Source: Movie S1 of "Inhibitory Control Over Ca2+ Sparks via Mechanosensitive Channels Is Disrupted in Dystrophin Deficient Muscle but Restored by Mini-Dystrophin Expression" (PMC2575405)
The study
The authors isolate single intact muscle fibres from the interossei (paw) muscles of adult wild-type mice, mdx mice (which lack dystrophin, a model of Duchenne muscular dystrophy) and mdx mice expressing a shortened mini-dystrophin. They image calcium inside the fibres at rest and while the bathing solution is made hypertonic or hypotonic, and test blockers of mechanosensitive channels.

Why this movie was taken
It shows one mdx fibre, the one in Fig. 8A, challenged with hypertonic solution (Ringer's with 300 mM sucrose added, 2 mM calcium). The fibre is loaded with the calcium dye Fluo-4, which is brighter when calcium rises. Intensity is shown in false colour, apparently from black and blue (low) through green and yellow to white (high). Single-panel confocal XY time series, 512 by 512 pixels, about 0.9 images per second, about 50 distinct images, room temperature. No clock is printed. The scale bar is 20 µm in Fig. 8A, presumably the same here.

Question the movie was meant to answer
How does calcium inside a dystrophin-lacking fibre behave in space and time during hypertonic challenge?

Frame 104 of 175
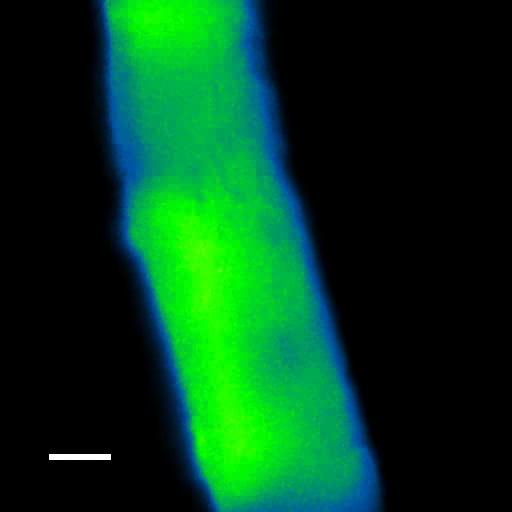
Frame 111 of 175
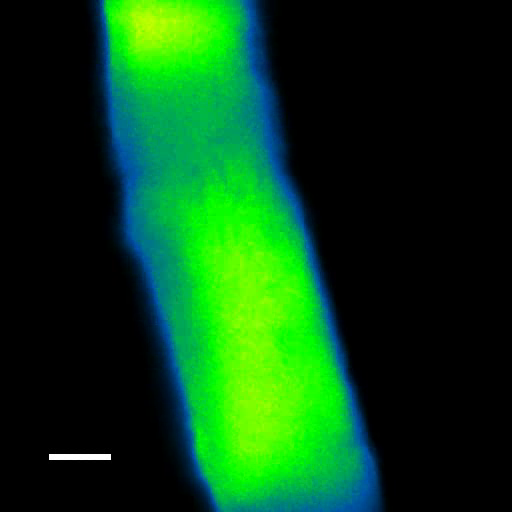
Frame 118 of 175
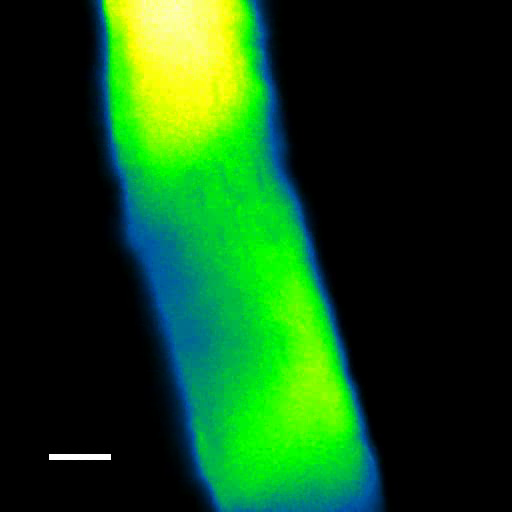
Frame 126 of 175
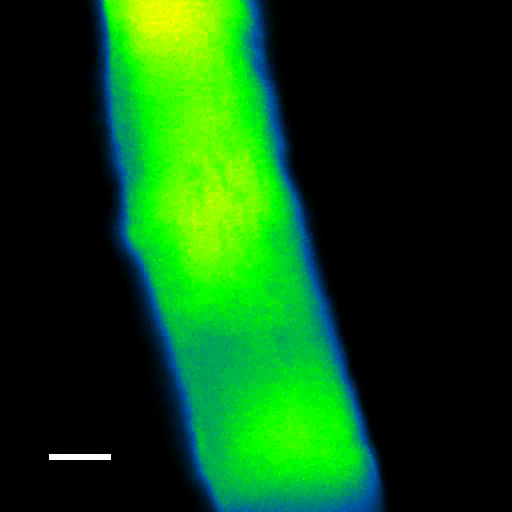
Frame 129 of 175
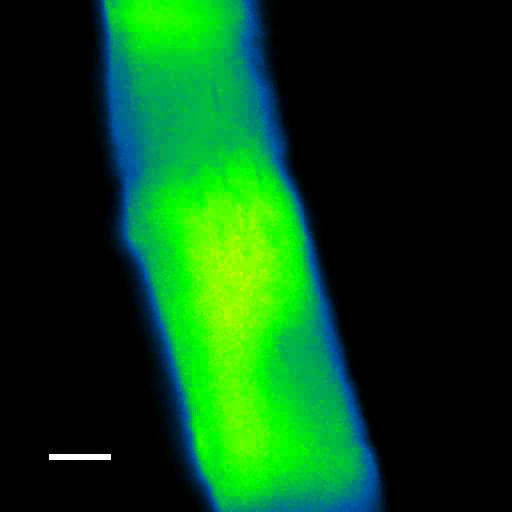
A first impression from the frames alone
A long strip of one flank releases calcium almost at once, far faster than the fronts travel. Seen: in three rounds (103 to 104, 126 to 129, 157 to 158) Fluo-4 rises along about 60-100 µm of one flank (if the bar is 20 µm) within about one image, while the focus pulse moves only about 16-25 µm. In the last pair the pulse acts as an internal clock: its normal displacement argues against missing images. Established: diffusion-coupled SR waves run at tens of µm/s or less. Inference: many sites reach threshold together, or something faster than diffusion of released calcium links them, such as membrane or T-tubule depolarisation or entry along that sarcolemma. A phase wave across SR reloaded at the same time would look the same.

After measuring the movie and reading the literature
Calcium waves turn sideways along one fibre flank
In two of the three named rounds the strip of muscle fibre that seemed to light up at once is an ordinary slow calcium wave arriving at a slant; in the third its outer edge does brighten nearly together, but gradually, and this movie cannot say why.

A dystrophin-lacking fibre in hypertonic solution fires repeated calcium waves. The first reader saw one flank brighten over 60-100 um in about one image, in three rounds, and asked whether something faster than released calcium links it.

First, what cannot be settled. There is no second movie, voltage record, depth or fast scan, and scan direction is unknown. In one of the three named rounds (images 30-31) the outer flank really is nearly simultaneous, or slightly distal-first. My two-dimensional timing cannot say how that flank was lit: simulated instant ignition followed by a slow inward wave fits exactly as well. By a loose brightness test, 47-75 um strips brighten within one interval in these rounds, more than the 26-31 um upstream.

What is seen. The 50 images are evenly paced, 1.09 s apart. The strip brightens in 3 of 3 named pairs, but 60-100 um doing most of its rise in one image occurs in 0 of 3: the strict measure gives at most 41 um, against 33 upstream. That measure is blind to slow rises, and the first named round is slow, taking 2.0-2.5 images. Its flank was rising two or three images beforehand, so the apparent jump is partly gap filling.

In the other two rounds the flank is not notably fast. Top-down, its edge travels at 36 and 32 um/s, where upstream fronts ran at 22 and 35; a bottom-up scan would make it 65 and 55. Fitted across and along the strip, these fronts run at 27 um/s, 38 degrees off the axis, and 15 um/s, 61 degrees off. Over the whole far stretch all three named rounds give 12-20 um/s whichever way the laser scanned. A slanted front sweeps along an edge faster than it advances, so no fast link is needed there. In the first named round the wave then crosses the fibre at about 12 um/s.

Cause is untested. A second flank site, a wave from another depth, or stores reloaded in step could each light the flank together; a fast trigger is less likely but not excluded there. The paper's impalements found no added depolarisation, but in other fibres and not during waves.

The source reports forth-and-back waves from distinct areas at 15-35 um/s and plots only a central line. What remains new is front direction and an early flank in 2 of 5 rounds of one fibre: unreported detail of a known wave.

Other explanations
1. Fast link (tubular depolarisation or sarcolemmal entry): about 0.05 in D and E, about 0.15 in C. For: C edge nearly simultaneous. Against: the rise lasts 2-2.5 images, and the order is distal-first in C but proximal-first in D and E. Fig. 9 shows no added depolarisation in hypertonic solution, in other fibres and not during waves. Figs 4 and 6 show that the spark increase does not need external Ca2+, but they concern sparks, not waves.
2. Front entering from outside the focal plane: about 0.35 as a contributor in C. Depth is unseen.
3. Phase wave over stores reloaded in step: about 0.3 as a contributor in C. Flank intervals are about 7.5-9 s (inference). Not separable here.
4. Missing images: about 0.03. Cadence is uniform and Fig. 8B fits 1.09 s per image, though its times may be calculated from image number.
5. Raster skew: a real modifier of edge speeds (D 36 or 65, E 32 or 55 um/s), small for far-stretch normal speed.

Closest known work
Nearest opened: PMC2575405 (source). Same fibre, same waves, same speed range. Left as new: only the oblique and broadside front direction and the early distal flank, in one fibre.
PMC9669649 (opened): Ca2+ waves in dysferlin-null mouse fibres after osmotic shock injury; different genotype and stimulus; passages read gave no front geometry. PMC5350183 (opened): store-overload release after Ca2+ injection in rat fibres; not a spontaneous wave. PMC4874460 (opened): 3D wave origins in heart cells; bears on out-of-plane origin. PMC4192700 could not be opened, a lead only. Frog hypertonic waves (source ref. 62) were known only through the source text, not found in open search.

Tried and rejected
My first draft said the far strip never exceeded 39 um and compared it with upstream values from a looser criterion. With the same criteria on both sides, the strict test gives similar lengths, while the loose test gives longer far strips; both are now reported. One-dimensional flank speeds ranged from 30 um/s to negative, hence 2D fits. Those fits were then tested by simulation: they detect 'all at once' (R2 0.14) and recover a 60 deg wave, but cannot tell broadside travel from flank-wide ignition followed by an inward wave. Repeated frames were checked and none was found missing. The focus pulse is not an independent clock, since it shares the 1.09 s sampling. Round A fits poorly (R2 0.52-0.55), and B moderately (0.80-0.82), so no speed claim rests on A.

